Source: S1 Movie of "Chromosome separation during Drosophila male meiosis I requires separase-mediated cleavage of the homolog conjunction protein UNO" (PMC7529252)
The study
Drosophila males pair homologous chromosomes for the first meiotic division (meiosis I) without crossing-over. The authors study uno, a previously uncharacterized gene whose protein co-purifies from testes with two proteins already known to be needed for holding homologs together.

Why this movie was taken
To follow chromosomes and centromeres live through meiosis I in a spermatocyte lacking uno function (uno cc1 over the deficiency Df(2R)Exel7094). Green is Cenp-A/Cid-EGFP, marking centromeres; grey is His2Av-mRFP, marking chromosomes (Gaussian filtered). Centromeres were tracked by software; the small pale spheres and short lines on the green dots appear to be these track marks. Single panel, spinning disc confocal, 60x objective, cells released from dissected testes, 25°C. Each frame is a maximum intensity projection of 45 sections 500 nm apart, taken every 45 s. Printed clock (h:min:s) runs from 0:00:00 to 1:00:00. Scale bar 3 µm.

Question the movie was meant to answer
How do the chromosomes and their centromeres behave during meiosis I when uno is missing, and how are they distributed at the end?

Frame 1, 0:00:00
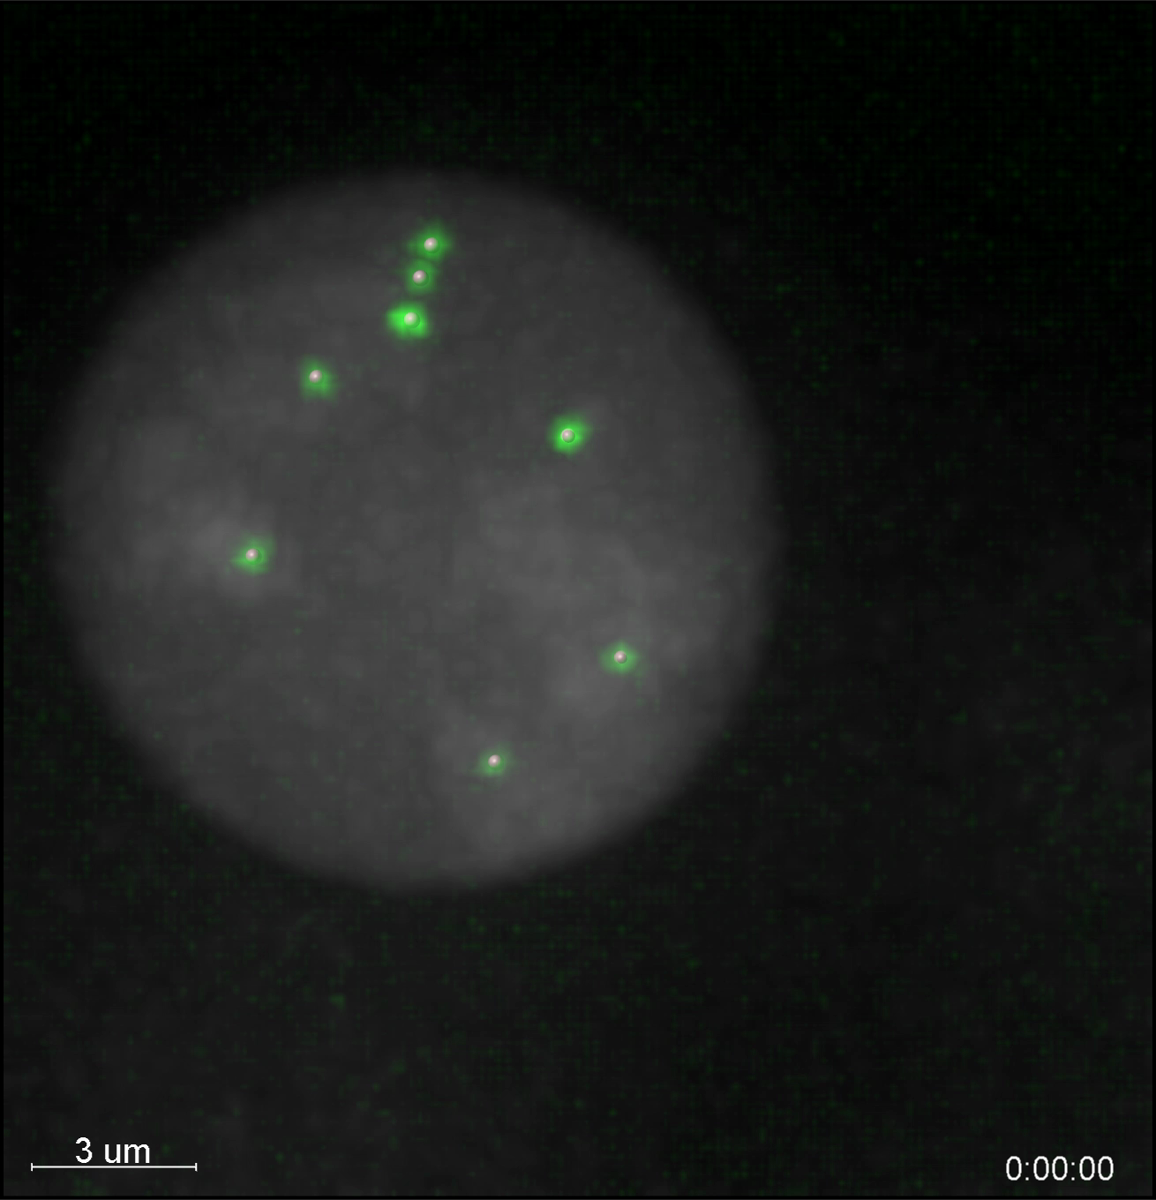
The cell is a Drosophila primary spermatocyte heading into meiosis I. It carries four chromosome pairs (X and Y, the two large autosome pairs and the tiny fourth chromosomes), each already replicated into two sister chromatids. Males do not cross over, so a protein linkage has to hold homologs together, and SNM and MNM are known parts of it. Normally this linkage lets each pair attach to opposite spindle poles and resist the pull, so the pair aligns as a bivalent until anaphase I, when homologs part and sisters stay together. Without uno, the test is whether chromosomes still behave as pairs or go to the poles independently.

The nucleus is still in late prophase I. His2Av fills a smooth sphere about 13 µm across with a sharp border, so the nuclear envelope is probably intact and much of the histone is unbound, while chromatin shows only as faint, ill-defined patches that have yet to condense. Cid marks eight separate centromeres, the number expected if every homolog is apart at its centromere and its two sister centromeres remain together. Three lie close together near the nuclear edge and the rest are scattered. That fits lost pairing but does not prove it, because in normal late spermatocytes homologous centromeres can also sit apart while the linkage holds elsewhere, and a projection hides depth.

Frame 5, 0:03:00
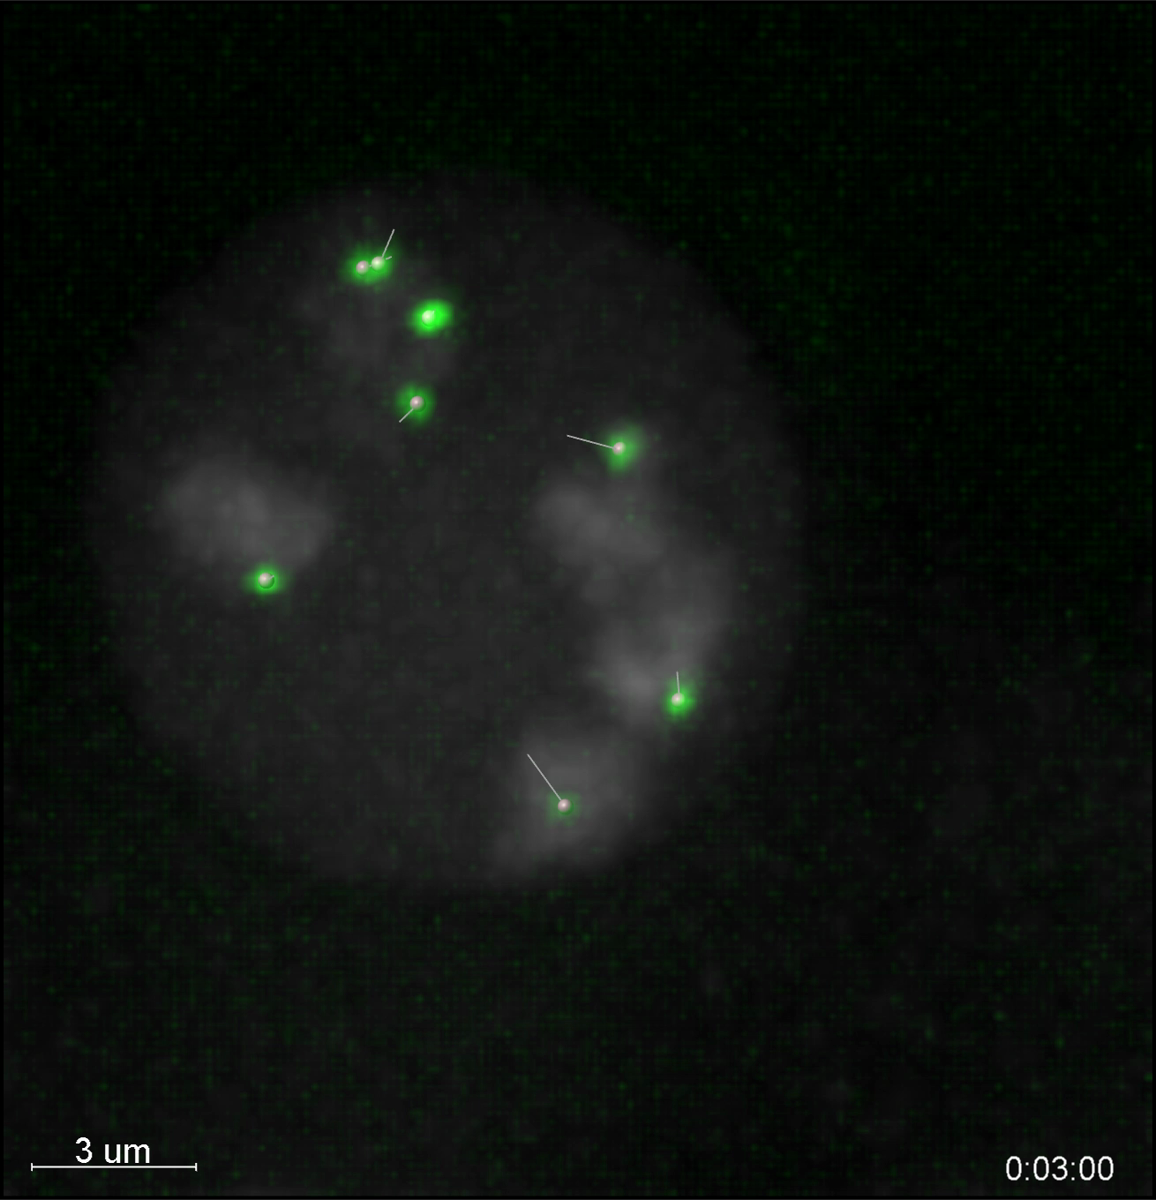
The nucleus is entering meiosis I: its envelope becomes leaky and its chromosomes begin to condense. The diffuse His2Av fades steadily after the first minute while chromatin stands out as compact masses, so unbound histone is probably escaping into the cytoplasm. The faint round border persists, which fits other work showing that membranes remain around the spindle region in fly spermatocytes after the envelope opens.

The centromeres also begin to move, in different directions and by up to about a micrometre in 45 s, more than drift of the whole nucleus would explain. Condensing chromatin probably drags them, since in other fly spermatocytes microtubules stay out of the nucleus for three to five minutes after the envelope opens (PMC5957430). The spindle is unlabelled, so early capture cannot be excluded. All eight Cid signals are still tracked. Two near the nuclear edge now nearly overlap, which in projection does not show pairing.

Several chromatin masses seem to carry one centromere each, where an intact bivalent should carry two. That hints at separated homologs, but adjoining masses still blur together.

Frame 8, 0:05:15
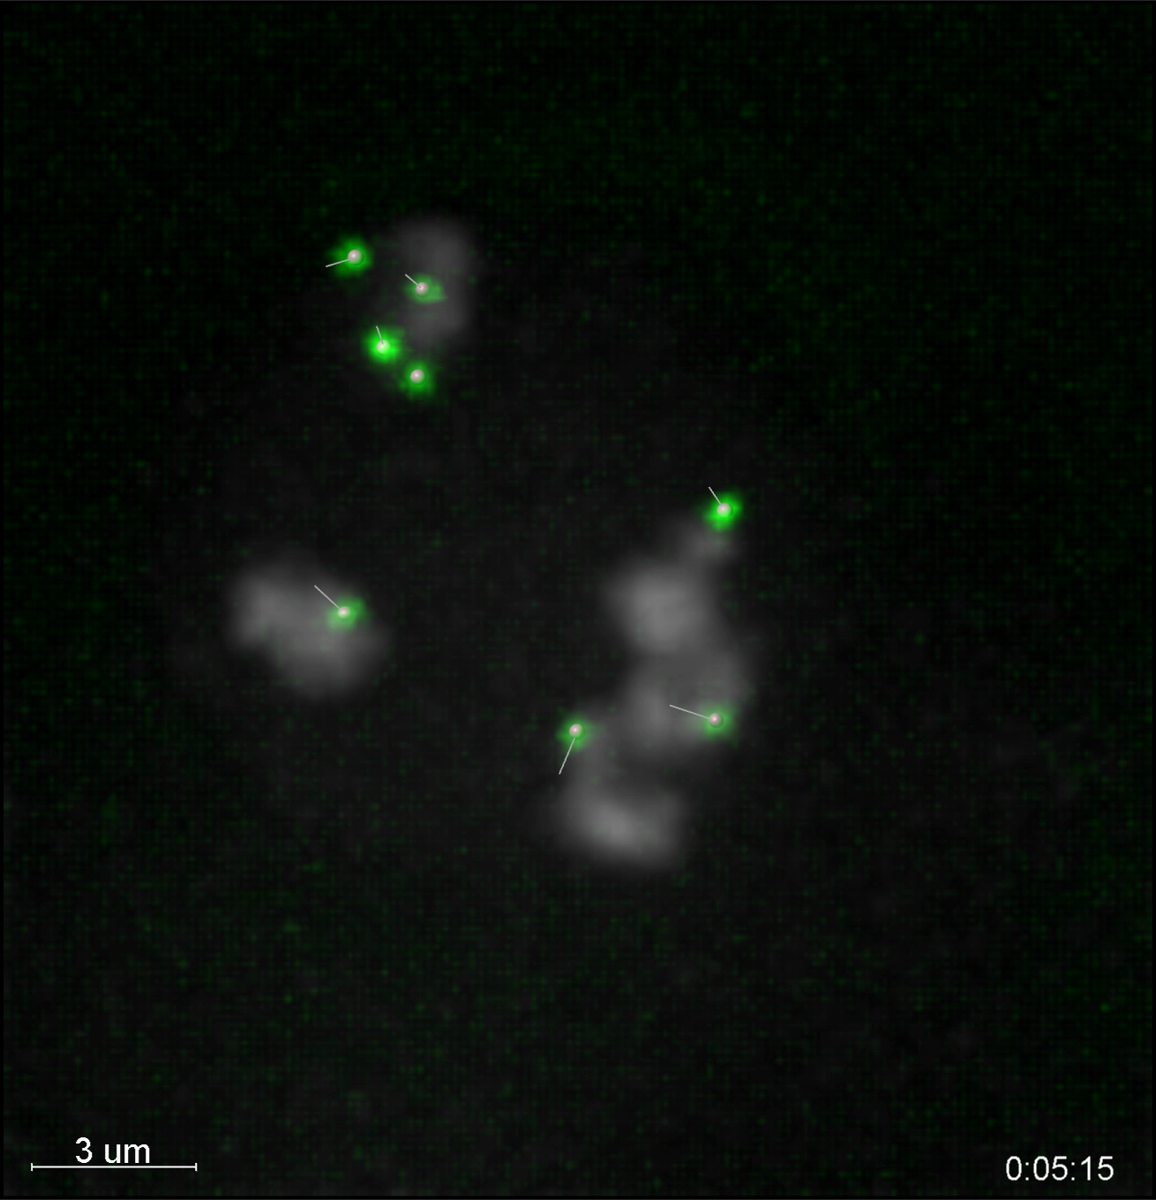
Free histone has almost completely left the nuclear region, and the chromosomes have condensed into separate bodies now under force. His2Av haze fades nearly to background while the chromatin brightens and tightens, as expected once the envelope is permeable in prometaphase I.

Centromeres now lead their chromosomes. One pulls a thin neck of chromatin behind it, another has swung out ahead of its mass toward the cell interior, and the centromere of the isolated mass jumped over 1 µm within 45 s. Kinetochores pulled by spindle microtubules would explain this, though microtubules are unlabelled.

Pairing loss looks more likely. The isolated mass carries a single Cid signal, and the opposite chain resolves into about three lobes with three centromeres. These are probably four unpaired large autosomes, leaving X, Y and the two fourths to the four-centromere cluster beside fainter chromatin. Touching lobes could still hide a linked pair. Eight signals persist, so sister centromeres still appear joined.

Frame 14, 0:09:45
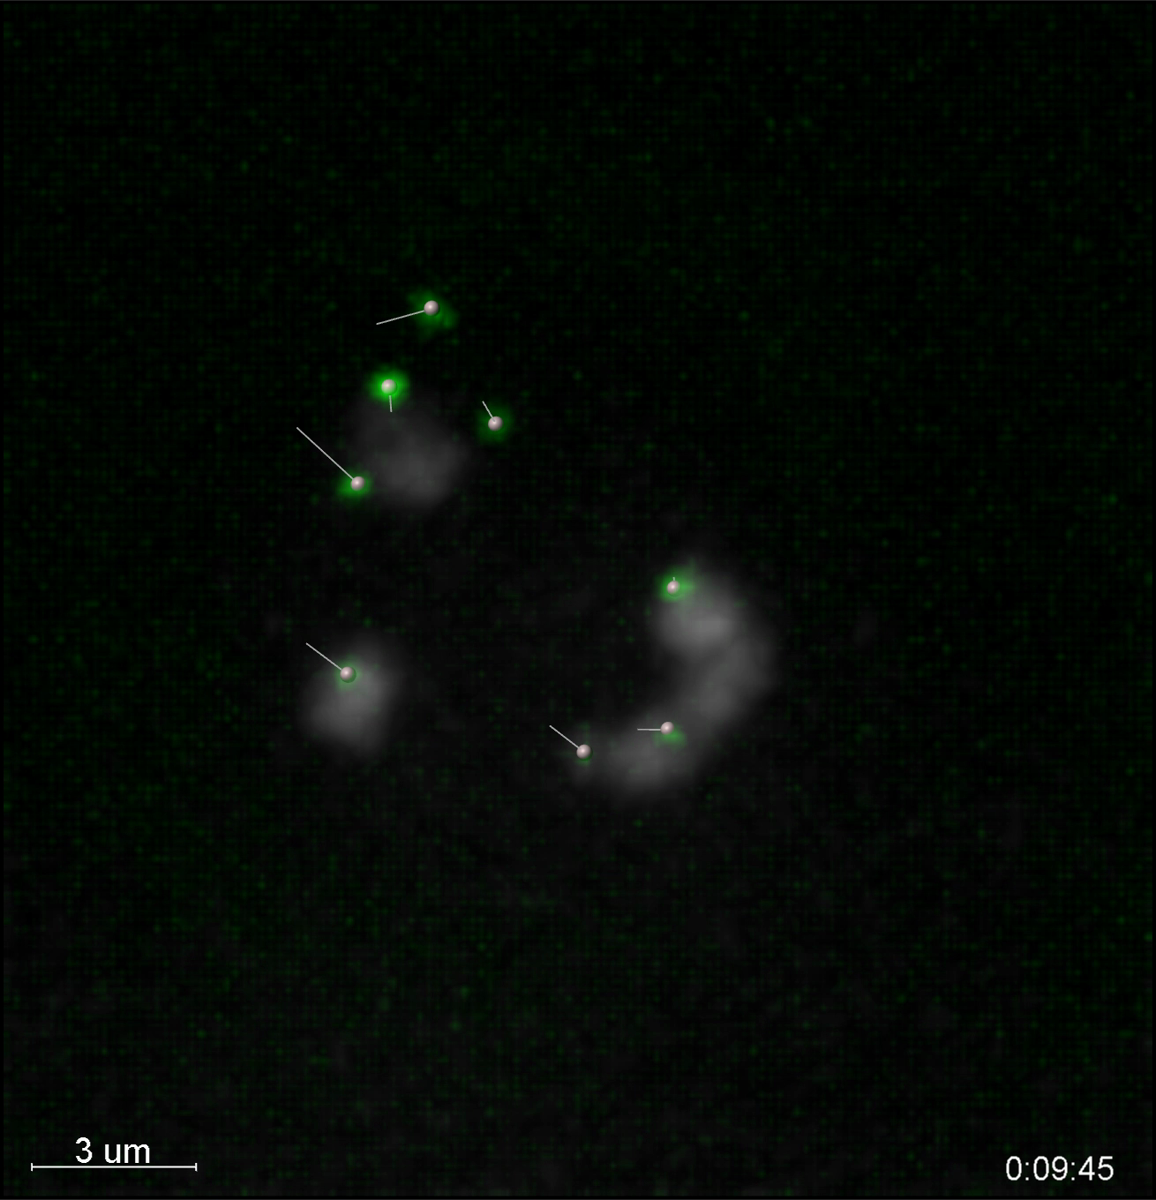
The chromosomes are in prometaphase I, being pulled about without settling into stable opposite-pole attachments. Around 0:06:00 two centromeres of the three-lobed chain jump about 2 µm in 45 s, and one swings clear of its chromatin before returning. Microtubules catching and releasing kinetochores would explain such swings, and in other fly spermatocytes these jumps also begin about five minutes after the envelope opens (PMC5957430). An intact bivalent could do this briefly, but the linkage should soon hold its two centromeres under opposed tension. Here all three end on the inner side of a smoother crescent.

The isolated mass rounds up and shifts inward, still with one Cid signal, the best evidence for an unpaired autosome. The lobes opposite now merge, but contact alone does not show pairing.

The four clustered centromeres move inward and spread independently around one faint mass. That mass is probably mostly the X, because the Y carries very little His2Av (PMC5957430). The centromeres with almost no visible chromatin may therefore be the tiny fourth chromosomes or the Y. Eight centromeres persist, with no sign of sister separation and no metaphase alignment.

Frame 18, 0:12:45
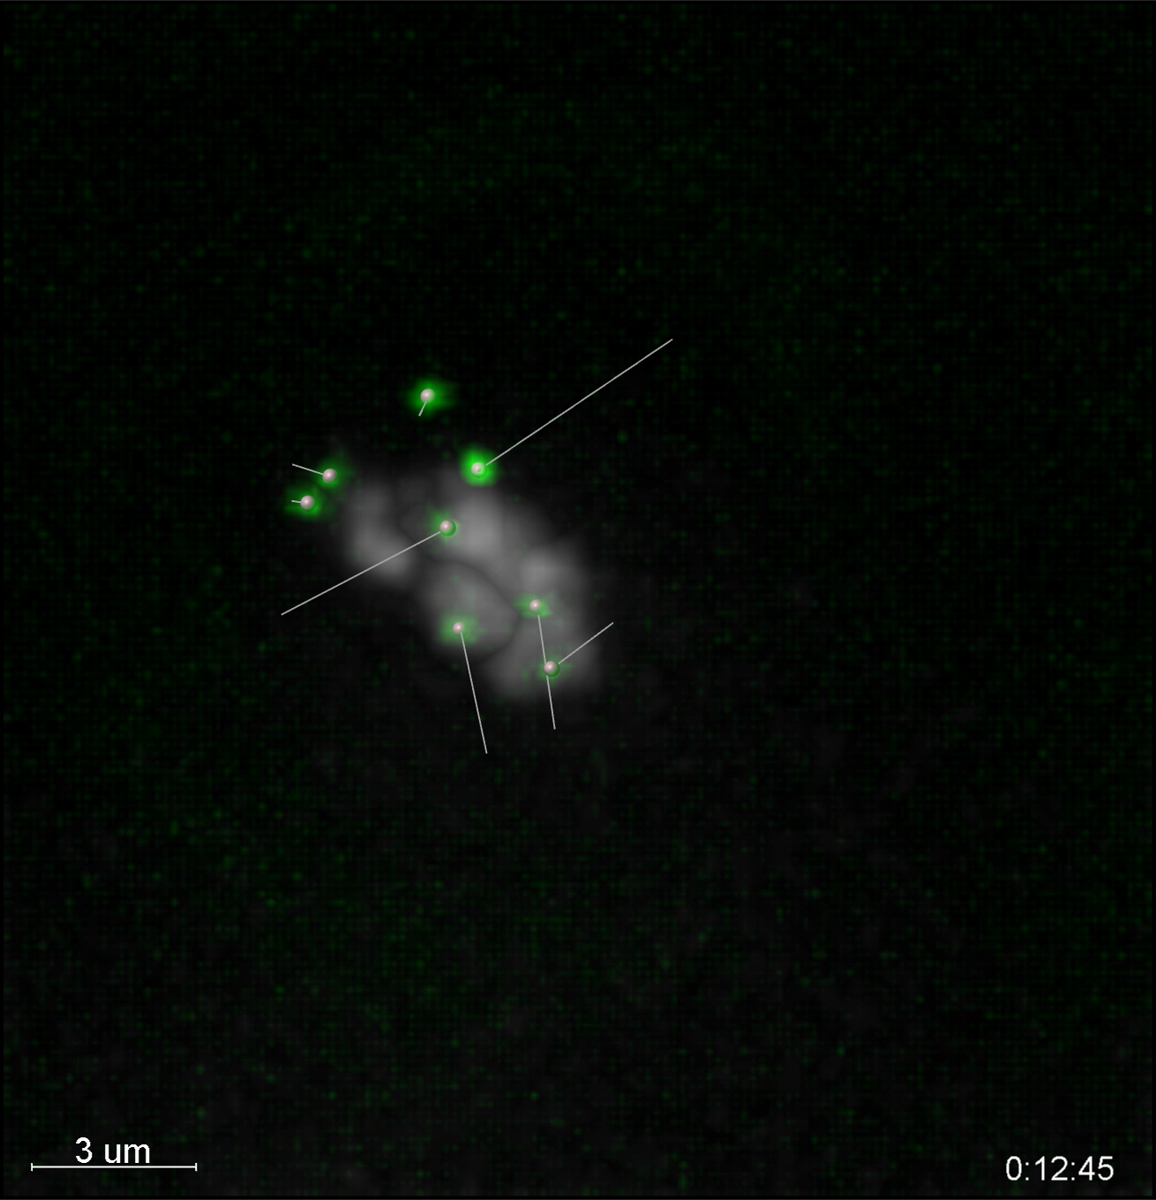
The chromosomes are now being drawn together, which may be congression on the forming spindle, but they do not align as pairs. Until about 0:11:15 they keep tugging independently. By 0:12:00 the isolated autosome has moved against the mass that is probably the X, while a lone centromere shoots almost 4 µm away with only a speck of chromatin. That speck would suit a fourth chromosome or the Y, which both show little His2Av, and the excursion shows that this centromere is not held to a partner. In the next 45 s it returns, and the autosomes sweep 1.5 to 3.5 µm into one lumpy cluster.

Such a near-synchronous move suggests that the whole spindle reorganised or rotated, though it is unlabelled. Since a projection hides depth, lobes that overlap here may still lie apart.

Crowding is not pairing: four centromeres sit over the autosomal chromatin and four along one side, not in opposed pairs under tension. Two of those four had met by 0:10:30, parted and met again. Eight signals persist, so sister centromeres still appear joined.

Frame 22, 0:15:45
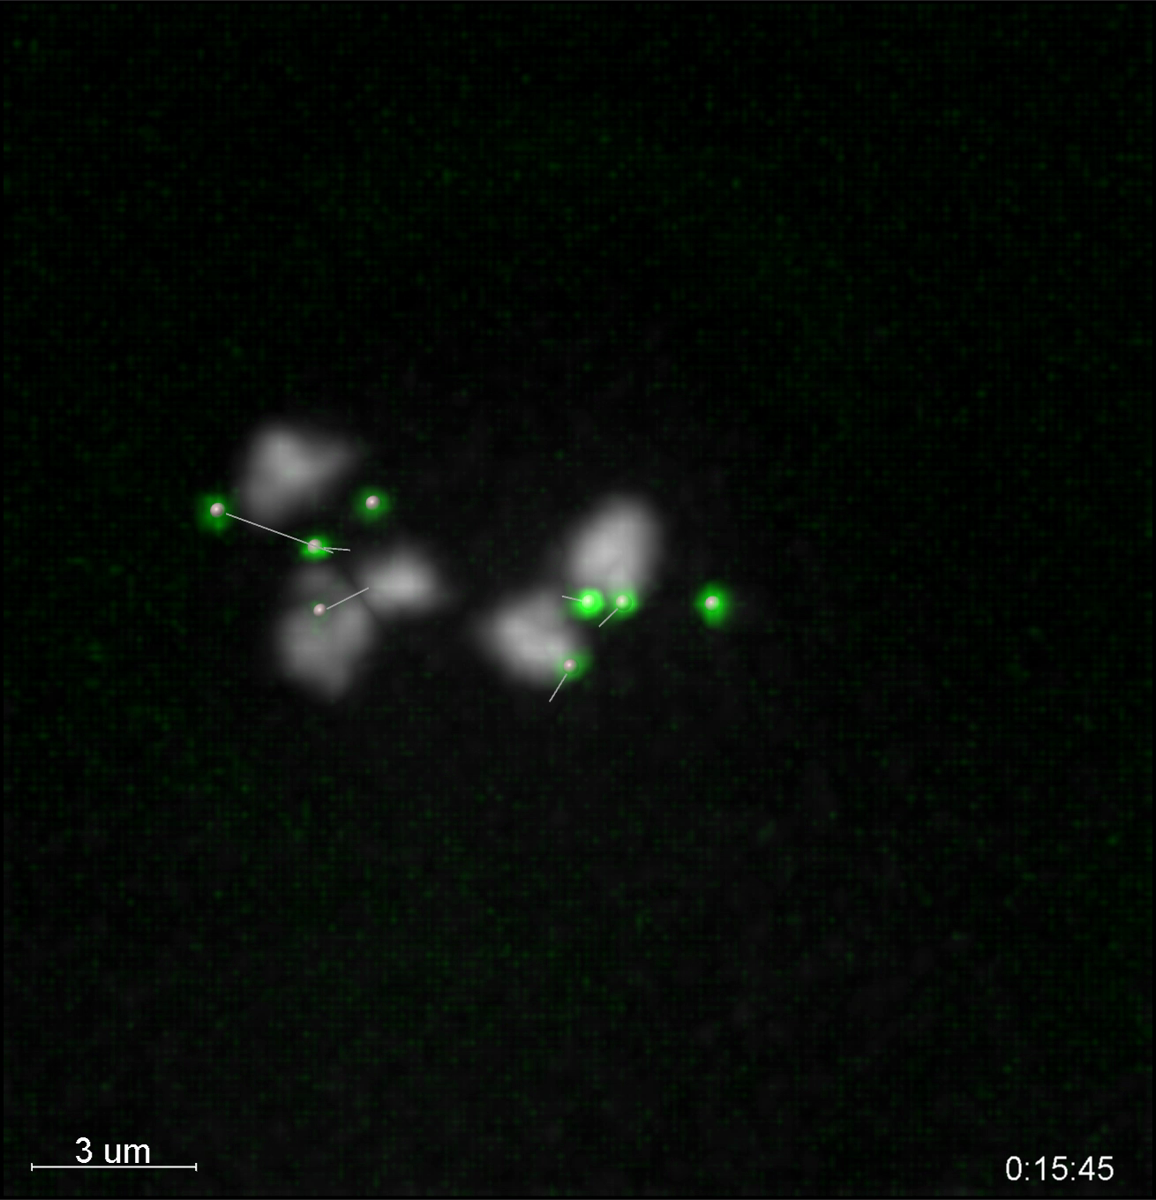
The cluster was brief rather than a metaphase alignment, which weakens my earlier suggestion of congression. Between 0:14:15 and 0:15:00 the chromosomes split into two groups with no visible chromatin bridge, probably near opposite poles of the unlabelled spindle.

I doubt this is anaphase I. The separation does not continue to 0:15:45, and one left-hand mass instead moves inward and narrows the gap. Unpaired chromosomes, with no partner to hold them at the equator, would drift to poles early in this way.

Just before the split, the tracks show one centromere crossing about 5.5 µm in 45 s from one side to the other, probably a fourth chromosome or the Y, since it carries little visible chromatin. Another moves the opposite way, so pole choice looks independent.

The groups now hold four Cid signals each, but three and two chromatin masses. An equal count does not show that homologs parted. Eight signals mean sister centromeres probably remain joined.

